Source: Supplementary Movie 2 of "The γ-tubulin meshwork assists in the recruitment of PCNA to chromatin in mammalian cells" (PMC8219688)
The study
The authors use human U2OS osteosarcoma cells and other cell lines to ask whether γ-tubulin, a protein of centrosomes that is also found in the cytosol and nucleus, has any part in where the DNA replication protein PCNA goes in the cell. They lower, restore or mutate γ-tubulin and follow PCNA by imaging and biochemistry.

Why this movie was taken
It is part of the live description of both proteins during S phase. The U2OS cells stably express TUBG shRNA, which lowers their own γ-tubulin, plus an shRNA-resistant GFP-γ-tubulin (green) that replaces it. They also express the cell cycle chromobody, an RFP-fused anti-PCNA nanobody (red), which shows the nuclear location of endogenous PCNA. The paper identifies the centrosome by its green γ-tubulin signal. Single panel, laser-scanning confocal time-lapse, one image every 5 min, 279 frames. No clock or scale bar is visible in the two frames checked; pixel size is not stated.

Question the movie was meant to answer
How are γ-tubulin and PCNA distributed in living cells over time, and how do their positions relate to each other?

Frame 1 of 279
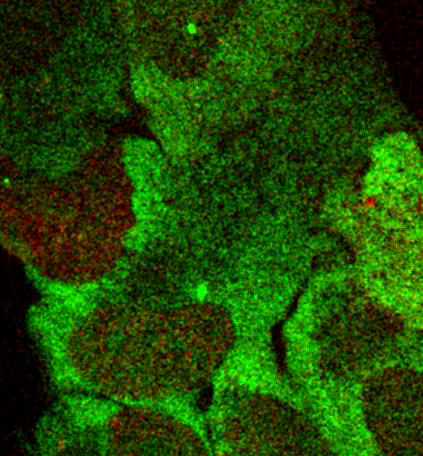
These U2OS cells run on GFP-γ-tubulin in place of most of their own γ-tubulin. γ-Tubulin is best known as part of the ring complexes that nucleate microtubules at the centrosome, but much of it is held in the cytosol and some enters the nucleus. PCNA is the sliding clamp that holds polymerases on DNA. In other work, it is spread through the nucleoplasm outside S phase and gathers into replication foci, small and scattered early, peripheral and perinucleolar in mid S, few and large late (PMC3447815). The chromobody binds endogenous PCNA, so the cells can be staged while the movie asks whether the two proteins' positions are linked.

At the start, the crowded cells look mostly interphase: several keep distinct nuclei from which the large cytosolic γ-tubulin pool is partly excluded. γ-Tubulin also concentrates in compact centrosomes, one of them just outside the central oval nucleus. That one is slightly elongated, perhaps because it holds two unresolved centrioles. Chromobody signal is mainly nuclear, but one cell on the left with little GFP-γ-tubulin carries it throughout an irregular area with no visible nuclear boundary, so part of it may be unbound chromobody in the cytoplasm. In the nuclei it is grainy, without clear foci, so S phase cannot be assigned from this frame. The γ-tubulin-rich cell at the right edge mixes both signals without a clear nuclear boundary; it may be rounded for mitosis or cut outside its nucleus. The chromobody spot at its margin could be an aggregate.

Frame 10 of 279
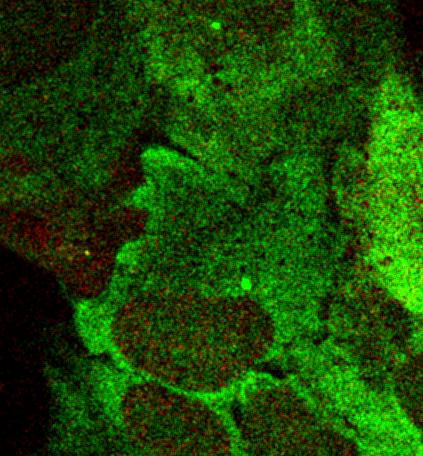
The cells crawl and reshape against one another over these 45 minutes, but none visibly changes cell cycle stage. The cleft between the central cell and its right-hand neighbour repeatedly changes shape and largely closes, while the central cell's left margin becomes lobed against the adjoining cell. Shifting actin-driven protrusions and cell contacts probably underlie this.

The central nucleus moves across the field, partly through shared drift, yet its centrosome keeps nearly the same place beside it. Known microtubule-motor and nuclear-envelope links could hold them together. The γ-tubulin focus varies in outline but does not split into separating poles. Chromobody signal remains grainy there, without clear replication foci.

The chromobody-rich, GFP-poor cell on the left changes its outline as a cell body would, and still shows no separate nucleus. The γ-tubulin-rich right cell lengthens without dividing, making mitotic rounding less likely.

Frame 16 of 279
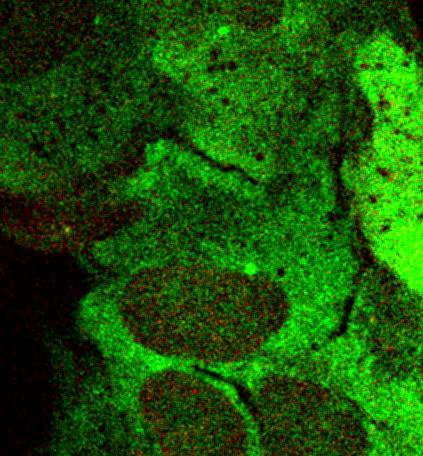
The cells keep renegotiating their borders over these 30 minutes, and none visibly enters mitosis. The chromobody-rich cell on the left withdraws the wedge it had pushed against the central cell. The central cell's lobes there smooth out and its cytoplasm spreads into part of the vacated space, probably by local protrusion as the neighbour retracts. On its other side, the cleft that had nearly closed reopens and persists, so those contacts seem to be labile.

The central cell's centrosome stays single and now lies against the nuclear envelope, having started slightly apart. The nucleus may have shifted toward it, though a change in optical section could contribute. The nuclei still show no stable PCNA foci, and the isolated chromobody point in the lower-left nucleus, seen only now, is probably noise.

The γ-tubulin-rich right cell becomes brighter without clearly contracting, and dark inclusions that exclude GFP appear in it, perhaps vacuoles. Thickening or a focus change explains the brightening as well as new γ-tubulin would.

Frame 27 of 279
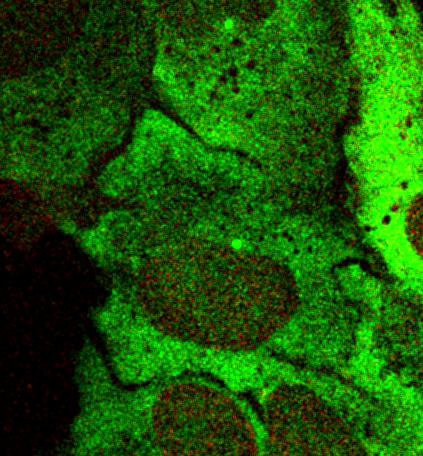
The central cell's centrosome stays tethered to its nucleus, but the two shift against each other over these 55 minutes. The γ-tubulin focus starts toward the right end of the upper nuclear envelope and moves steadily toward its middle without leaving it. Motor forces on microtubules may be sliding the centrosome or turning the nucleus; this section cannot separate them. Elongated at times, the focus never resolves into two poles, and the chromobody signal still forms no replication foci.

At the borders, the right-hand neighbour appears to push a γ-tubulin-containing lobe into the cleft, which then flattens against the central cell, probably an actin-driven protrusion. On the left, the chromobody-rich cell retreats further as the central cell's edge becomes lobed, and a cleft opens beneath it.

The γ-tubulin-rich right cell now shows the edge of a nucleus, with chromobody inside and GFP largely excluded. It is therefore in interphase, and its missing nuclear boundary reflected where the field cut it, not mitosis.

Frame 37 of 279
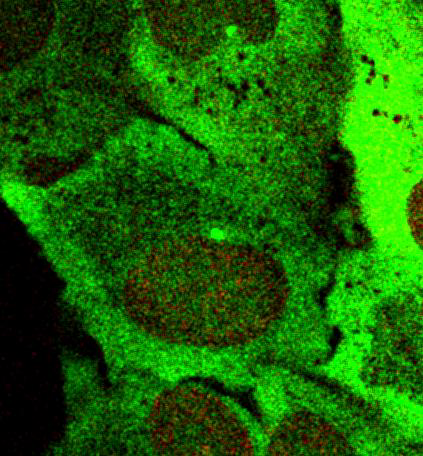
The central cell spreads into space the chromobody-rich cell has given up. Its two left-hand lobes lose the notch between them by mid-interval. A broad γ-tubulin-containing protrusion then advances along the cell-free area, leaving only a small chromobody-positive patch against the upper-left neighbour. Release of that contact probably let actin-driven protrusion proceed. The right-hand cleft flattens, reopens and ends as separate gaps, so those contacts remain labile.

The central centrosome stays beside the nucleus and for the last half hour is clearly elongated, ending as a larger focus with a smaller one touching it. This supports two closely paired centrioles or centrosomes, but without separation it does not show mitotic entry.

The upper cell's nucleus comes into view around its centrosome, which now sits in a notch in the nuclear outline. Microtubule forces centred there probably indent the envelope, though nuclear movement or focal drift brought it into view. Chromobody signal remains nuclear, without replication foci or clear enrichment at either centrosome.

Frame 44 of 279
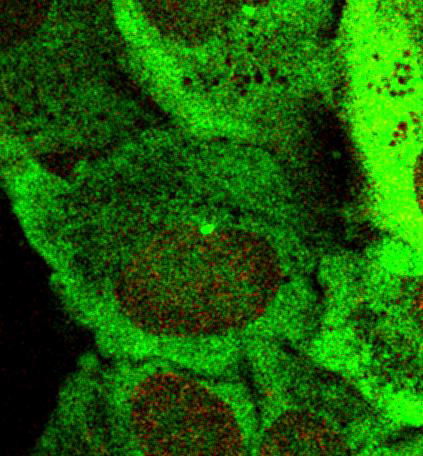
The central cell's centrosome stays anchored to its nucleus and presses closer, ending against or slightly within the envelope's outline. The paired γ-tubulin focus changes shape and tilt without separating, so the two parts still behave as one microtubule-organizing centre, with no sign of spindle assembly. Chromobody signal stays nuclear and grainy, without discrete replication foci or enrichment at the centrosome; S phase cannot be assigned.

The cells mainly remodel their contacts. The gaps beside the right-hand neighbour lengthen into a nearly continuous cleft, then the lower part closes within the last five minutes, probably as actin-driven protrusions meet. The lower cell also closes most of its gap with the central cell. Above, the upper cell shifts toward the edge of the field, its nucleus and centrosome still partly in view, while a γ-tubulin-poor zone widens between it and the γ-tubulin-rich cell. A small γ-tubulin focus persists there over the last 15 minutes, perhaps the centrosome of a thin, low-expressing cell, or a cell fragment.

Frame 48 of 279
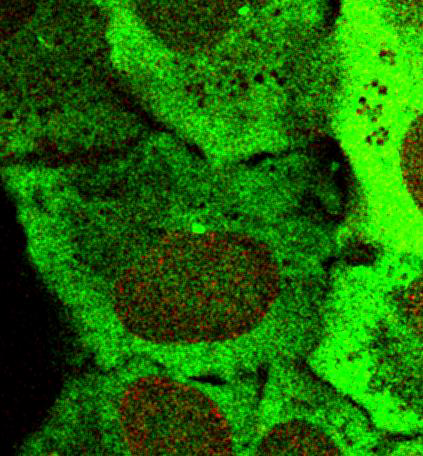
The cells again rebuild their contacts during these 20 minutes, with no sign of mitotic entry. The right-hand neighbour gathers γ-tubulin-rich cytoplasm behind a pointed corner where it meets the central and lower cells. Its upper cleft with the central cell narrows while the lower part reopens, then closes again by the end; meanwhile a seam opens along its lower border. Local actin protrusion and thickening probably explain this, though a focus change could add to the brightening. A new gap also opens between the central and upper cells within five minutes and is still there at the end.

The central centrosome rounds up, then ends elongated again at the nuclear edge, perhaps because its paired parts turn relative to the section. Chromobody remains nuclear, without clear replication foci or centrosomal enrichment.

The small γ-tubulin focus in the shrinking dark gap persists throughout, supporting a real structure of unknown identity.

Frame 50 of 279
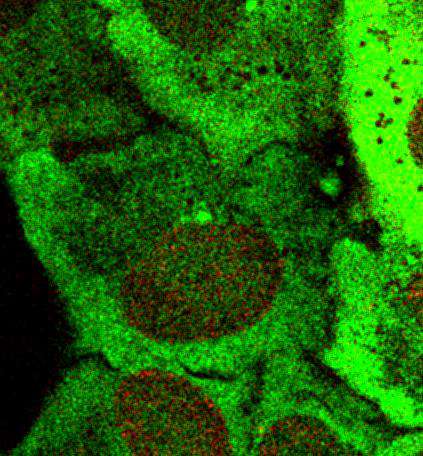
The cells keep reshaping their contacts over these 10 minutes without signs of mitotic entry. In the γ-tubulin-poor gap beside the γ-tubulin-rich cell, a faint patch becomes a compact, brighter body, with the smaller persistent focus still next to it. The new body is much larger than the centrosomes here, so it is more likely a rounded protrusion or cell fragment gathering cytosolic γ-tubulin than a new organizing centre, although a focus change could contribute.

The right-hand neighbour's pointed corner blunts slightly in the last five minutes, and the cell extends a rounded lobe at its other end, beside the γ-tubulin-rich cell, probably by redistributing cortical contraction and protrusion. The gap between the central and upper cells narrows to a fine seam.

The central centrosome broadens, then appears rounder with a fainter patch to one side. This could be its paired part tilting apart, but one frame cannot establish separation. Chromobody stays nuclear and grainy, so replication remains unstaged.

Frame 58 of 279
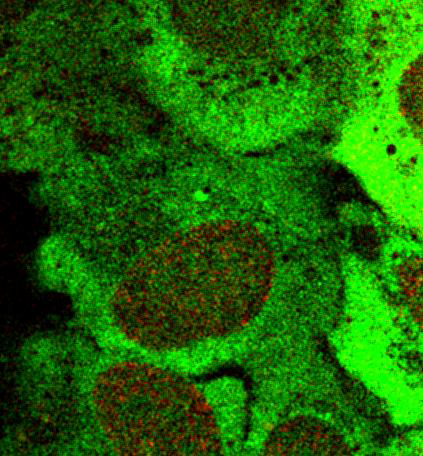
The central cell's centrosome moves off the nuclear envelope over these 40 minutes. A strip of cytoplasm opens between them, widest at the end, as the nucleus narrows and its long axis tilts. Shifting microtubule and actin forces on either body could do this, though nuclear turning out of the section may contribute. The γ-tubulin focus shows no lasting split, so the side patch I suggested might be a separating partner remains unsupported.

Chromobody in the central nucleus is now somewhat brighter than at the start, is slightly stronger along parts of the nuclear rims, and its fine grain partly recurs from one frame to the next. Many small PCNA sites would look like this, so early S phase is possible, but no focus stands out clearly enough to call.

The γ-tubulin-rich cell pushes a blunt corner toward the upper cell. The round body and its small companion persist beside it, then disappear together, probably absorbed, displaced or moved out of focus; this favours protrusions or fragments over an organizing centre. The central cell's free margin breaks into lobes as parts retract, while the lower-left cell spreads faintly into cell-free space. Below, separate gaps join into a cleft around a wedge of cytoplasm.

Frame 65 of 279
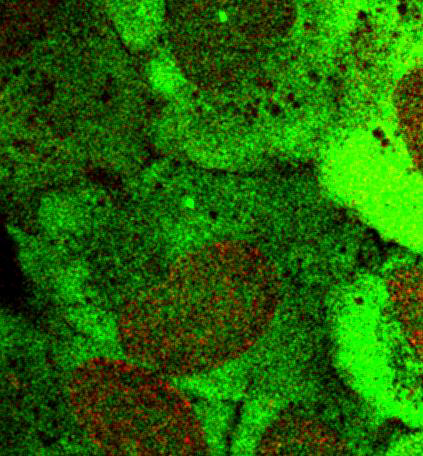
The central cell pushes its free margin outward over these 35 minutes. Its left-hand lobes broaden and merge into a sheet that, with the lower-left cell spreading below, fills most of the remaining cell-free space, probably by actin-driven protrusion. Its nucleus and centrosome stay apart, and their separation widens slightly. In the last frames the nuclear side facing the centrosome becomes flattened to slightly concave; microtubule forces could press there, though a tilted section could look similar. The γ-tubulin focus rounds up again without splitting, so spindle assembly remains unsupported.

The γ-tubulin-rich cell's blunt corner swells into a broad lobe, and the gap beneath it narrows to a thin cleft. Two of its GFP-excluding inclusions end side by side, probably carried by cytoplasmic flow or motors. Below, the cleft around the wedge of cytoplasm loses its upper arm, leaving a vertical slit.

As the upper cell moves into view, its centrosome appears within the nuclear outline, probably in an indentation or overlying the nucleus. Chromobody forms no clear discrete foci and no centrosomal enrichment.

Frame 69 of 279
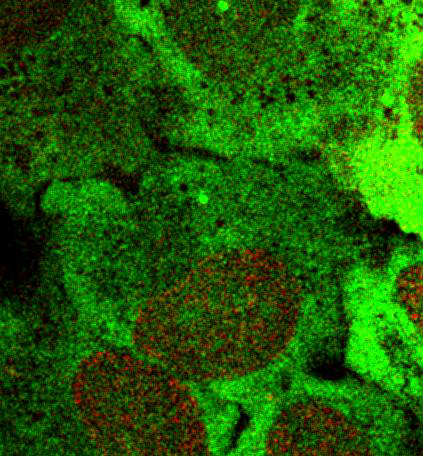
The right-hand neighbour now retracts from its lower contact rather than spreading. Its γ-tubulin-rich cytoplasm shortens toward its nucleus, the trailing part thins, and within the last ten minutes a gap opens at its lower corner and enlarges, while the lower cell spreads beneath it. Actomyosin contraction with contact release probably drives this. The γ-tubulin-rich cell also draws back its broad lobe, which fades along its ragged leading edge, so that protrusion was transient; some of the fading may reflect thinning. The central cell's upper-left lobe rounds up as a seam opens beside its neighbour, and cell-free space widens again.

The central centrosome lengthens briefly, then ends round and unsplit, a little farther from the nucleus. The pair therefore move together toward the right-hand neighbour but remain loosely coupled, with no spindle assembly.

The lower-left nucleus carries chromobody grains along its rim that recur between frames, and the central nucleus shows weaker ones. This suggests PCNA gathering at small replication sites, so both may be in S phase, though no single focus is resolved. Chromobody is coarser and stronger in the right-hand neighbour's nucleus, but too little of it is in the field to follow its grains. No centrosomal enrichment appears.

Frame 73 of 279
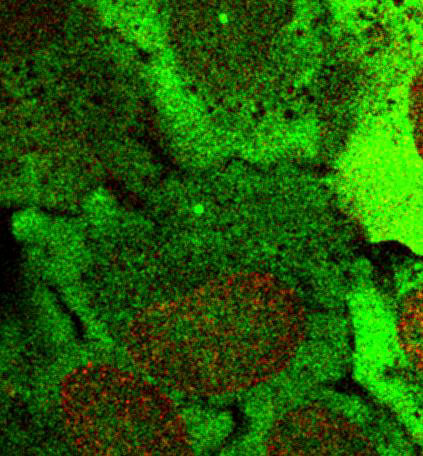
The central cell spreads back into space it had lost on its right. Its cytoplasm, with the lower cell's, fills most of the gap at the right-hand neighbour's lower corner within five minutes; the gap is a thin seam after 15 minutes, then partly reopens. That retraction was therefore brief, and actin-driven protrusion probably closed the space. A sharper gap meanwhile opens between this neighbour and the γ-tubulin-rich cell, whose ragged margin becomes smooth and arched, as expected for a contracted edge under tension.

On the left, the central cell's rounded lobe collapses within five to ten minutes. Two smaller lobes then appear, one farther out, and a slit opens along the lower-left border.

The central centrosome stays round and single while the nucleus moves farther from it, again suggesting loose coupling without spindle assembly. Chromobody remains stronger along the rims of the central and lower-left nuclei, and the rim grain keeps recurring between frames. In other work, peripheral PCNA foci mark mid S phase (PMC3447815), so both cells may be in S phase; because the individual foci are barely resolved, the sub-stage is still a guess.

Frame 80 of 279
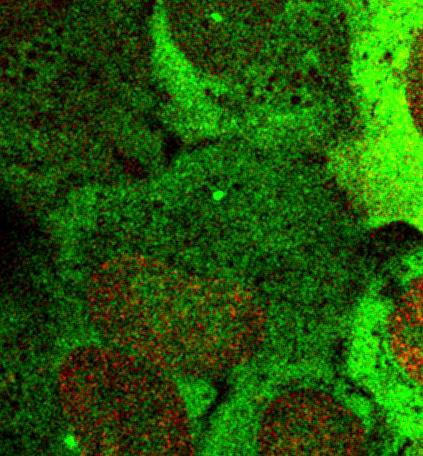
The central cell's nucleus turns and changes shape while its centrosome stays in the cytoplasm. Over these 35 minutes the nuclear long axis swings from one diagonal tilt through level to the opposite tilt, and a shallow dip appears midway on the side facing the centrosome and persists as a weak concavity. Dynein or actin forces on the envelope could turn and bend it, though a changing section may contribute. The γ-tubulin focus moves the other way, toward the γ-tubulin-rich cell, and ends slightly elongated but unsplit, so spindle assembly remains unsupported.

The central cell's left lobes merge into a smoother sheet and the slit beneath them closes, reopens briefly and closes again. The γ-tubulin-rich cell's lower lobe fades, probably by thinning. The lower-left cell's likely centrosome comes into view beside its nucleus.

Chromobody in the central nucleus continues to brighten, now in the interior as well as along the rim, so the rim stands out less. The lower-left nucleus keeps its rim grains. Both still fit S phase, with PCNA loading at more sites inside the central nucleus or the section passing through a different level. The right-hand neighbour's nucleus remains strongest and patchy, but lies too near the edge to stage.

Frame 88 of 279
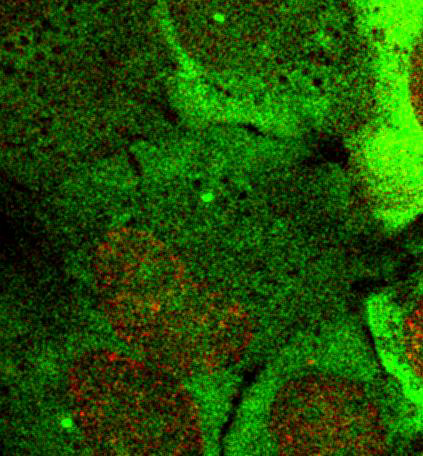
The central cell's nucleus bends further. The weak concavity facing its centrosome deepens into a waist by about mid-interval, leaving two lobes along a steeper axis, while the upper lobe moves somewhat toward the centrosome. Microtubule or actin forces, or pressure from the crowded lower-left nucleus, could fold the envelope, though a changing section may contribute. The γ-tubulin focus stays single and the nuclear boundary intact, so this is reshaping in interphase, not mitotic entry.

The cell is now probably in S phase. Chromobody outlines both lobes as a beaded rim, and a few brighter spots inside the nucleus hold their places over consecutive frames, as PCNA gathered at replication sites would. The lower-left nucleus keeps a similar beaded rim. The right-hand neighbour stays patchy but too close to the edge to stage.

On the right, two cells withdraw. The γ-tubulin-rich cell draws its ragged lower side into a narrower, blunt end, and a gap opens in the last 15–20 minutes where it met the upper and central cells. The right-hand neighbour pulls back behind a smooth edge as its lower-left seam lengthens, suggesting actomyosin tension. The lower-left focus persists beside its nucleus, supporting a centrosome. A tiny cytoplasmic spot carrying both signals above the lower nucleus recurs late, perhaps an aggregate or autofluorescent lysosome.

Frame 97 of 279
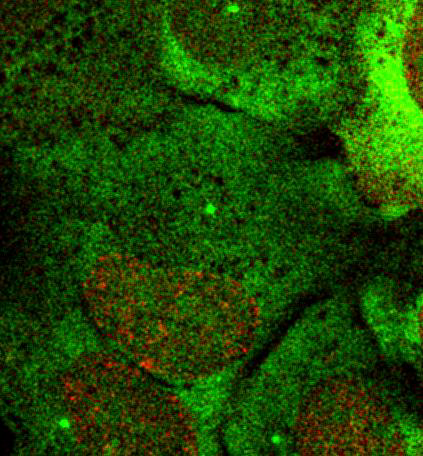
The central cell's nucleus unfolds over these 45 minutes. Its waist broadens within the first 15–20 minutes, and by the end the two lobes form a fuller bean whose long axis has swung back toward level, with only a shallow dip facing the centrosome. The fold was therefore reversible, as expected if microtubule, actin or crowding forces deform an intact envelope, though a changing section may add to it. The centrosome moves slightly the same way and stays single.

The right-hand neighbour extends a blunt, γ-tubulin-rich tip for about 15 minutes, then draws back and dims as its nucleus largely leaves the field, probably by retraction and thinning. Beside it, the cleft between the central and lower cells lengthens. The lower cell's nucleus shifts away, and its likely centrosome appears nearby. The γ-tubulin-rich cell's lower end also fades, late, probably by thinning.

PCNA sites in the central nucleus become easier to see. Beads line its rim, brighter patches recur inside it and against the lower-left nucleus, and they stay in place over several frames, which strengthens S phase with a peripheral pattern. The lower-left nucleus shows the same at its own rim. No centrosome shows chromobody enrichment.

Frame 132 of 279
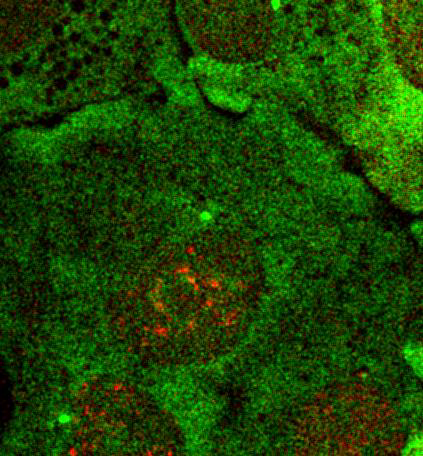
The central cell is now unmistakably in S phase: over nearly three hours its rim and interior PCNA sites grow into distinct bright foci. Spots first strengthen at the nuclear edge and interior, then become brighter and more clustered inside in the last hour, while the surrounding nucleoplasm dims. By the end they partly ring a chromobody-poor area, perhaps a nucleolus. In other work, peripheral and perinucleolar foci mark mid S and fewer, larger foci late S (PMC3447815), so this cell is probably moving from mid toward late S, though a changing section could exaggerate the inward shift.

The lower-left nucleus lags. Its peripheral grains sharpen into foci over the first hour, spread along the rim and grow, but have not yet gathered inside. The lower nucleus stays diffuse, so the cells are asynchronous. The central nucleus rounds and approaches its centrosome, which elongates at times without separating and gains no visible chromobody.

The γ-tubulin-rich cell dims and broadens, probably flattening, along a long cleft, as the central cell spreads rightward.

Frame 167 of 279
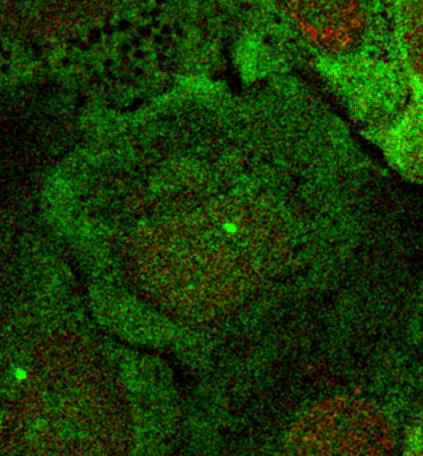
The central cell finishes S phase and probably enters G2. Its PCNA foci coalesce into fewer, larger spots within 30 minutes, drop to about three by an hour and one by 85 minutes, then vanish by about two hours, leaving weaker, diffuse nuclear chromobody. PCNA clamps are probably unloaded as the last heterochromatin is copied. The lower-left cell repeats the sequence up to an hour later: peripheral foci give way to a few interior clusters, and none remain at the end. This supports mid-to-late S order and makes a focus artefact unlikely. The upper nucleus, by contrast, gains patchy chromobody and may be in S phase.

The central centrosome resolves into two γ-tubulin spots of similar brightness, about one focus-width apart, 15 minutes into the interval and again an hour later, then closes up each time. The lower-left centrosome stays single in those frames. This probably shows two linked centrosomes or centrioles, as expected once centrosomes duplicate in S phase, rather than spindle poles moving apart. The pair ends over the nucleus without chromobody enrichment.

The brightest late foci in both nuclei also carry a little GFP, more where the chromobody is brighter. γ-Tubulin beside PCNA could do this, but so could bleed-through.

A seam separates the upper cell from the γ-tubulin-rich cell, and the cleft beside the central cell, broken up midway, reopens.

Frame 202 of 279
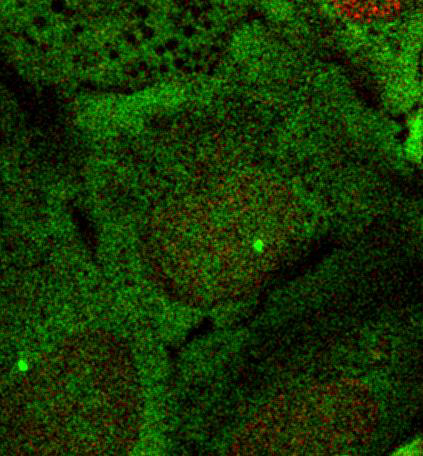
The central cell stays in what is probably G2. Nearly four hours after its last PCNA foci vanished, its chromobody signal is still diffuse inside an intact nucleus, and no foci return over these three hours. The lower-left nucleus also stays diffuse. This supports my reading that both finished S phase, with PCNA probably no longer loaded at replication sites in large clusters. The upper nucleus keeps stronger, patchy chromobody as it slides out of view, so it may still be replicating.

The central centrosome stays a single γ-tubulin focus and shifts slightly over the nucleus toward its lower right side. It probably lies above or below the nucleus or in an indentation. It gains no chromobody, and no second pole appears, so mitotic entry is not visible.

The central cell spreads toward the γ-tubulin-rich cell, narrowing most of their cleft after about 90 minutes. Below, a gap opens after an hour and soon closes; a seam then forms alongside the nucleus, consistent with labile contacts.

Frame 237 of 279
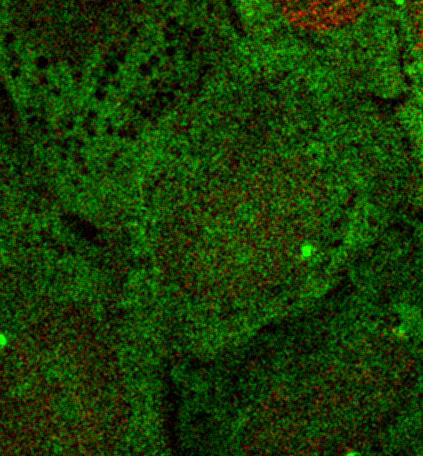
The central cell remains in what is probably G2, now more than six hours after its last PCNA foci vanished. Its chromobody signal stays weak and diffuse, with no foci returning, and the cell stays spread with no sign of rounding for mitosis. The lower-left nucleus also stays diffuse. The nuclear boundary of the central cell blurs late as GFP and chromobody look more alike on both sides; a focus change explains this at least as well as γ-tubulin entering the nucleus.

The central centrosome slides over about an hour to the nuclear edge and stays near it. It elongates briefly but does not separate into poles, and it gains no chromobody. The upper nucleus keeps strong, patchy chromobody without resolving into a few large foci, so high chromobody levels remain an alternative to S phase.

The upper-left cell with GFP-excluding inclusions spreads down against the central cell, nearly closing the gap beside it, probably by actin-driven protrusion. The γ-tubulin-rich margin on the right dims, while the clefts left of and below the central cell continue to close and reopen.

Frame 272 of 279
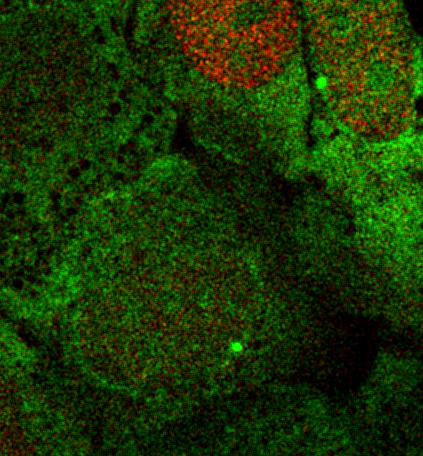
The central cell still shows no sign of mitosis, more than nine hours after its last PCNA foci vanished. Its chromobody stays weak and diffuse in an intact nucleus. In other work, mean G2 is about 3.4–4 h in U2OS and two other human cell types, though variable between cells (PMC6423720), so delay or arrest is possible, perhaps from imaging stress or altered γ-tubulin. Its nuclear boundary sharpens again early on, so the earlier blurring was probably focus rather than γ-tubulin entering. The centrosome stays coupled to the nuclear edge, elongates briefly, then ends compact just inside the nuclear outline, unsplit and without chromobody.

A cleft opens along the lower-left cell within about 90 minutes, leaving its margin smooth, as under actomyosin tension; dim cytoplasm later refills much of it.

Two late shifts of the whole field, not migration, bring the upper nucleus back and then reveal the γ-tubulin-rich cell's nucleus, with a centrosome beside it across a seam from the upper nucleus. Both nuclei hold chromobody around chromobody-poor areas, perhaps nucleoli, in fine grains that recur between frames, unlike the central nucleus. That fits early S phase, with many small PCNA sites, and the absence of a late-S pattern does not exclude it if early S is long. High chromobody levels could also add to the upper nucleus's brightness.

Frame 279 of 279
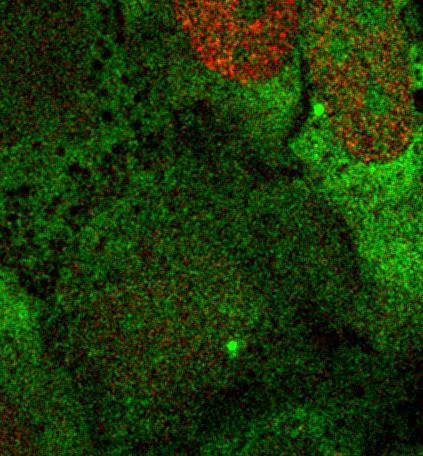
The γ-tubulin-rich cell advances past the upper cell over these 35 minutes. Its nucleus and centrosome move together toward the central cell, keeping their spacing, so the pair stays coupled, while the upper nucleus hardly moves relative to the central cell and only the upper cell's lower tip draws back. By the last frame the γ-tubulin-rich cell pushes a pointed corner into the seam, probably by actin protrusion after local contact release. The wide gap beside the central cell's nucleus fills with dim cytoplasm, mostly over about 15 minutes in mid-interval, leaving a slit.

The central cell ends the movie in interphase, about ten hours after its last PCNA foci vanished, so prolonged G2 or arrest remains possible. Its nuclear boundary blurs again, probably through focus. Its centrosome elongates briefly but stays unsplit, without chromobody. Across the movie, PCNA shows no visible centrosomal enrichment; only the GFP on the brightest S-phase foci hints that the two proteins meet, and bleed-through is not excluded.

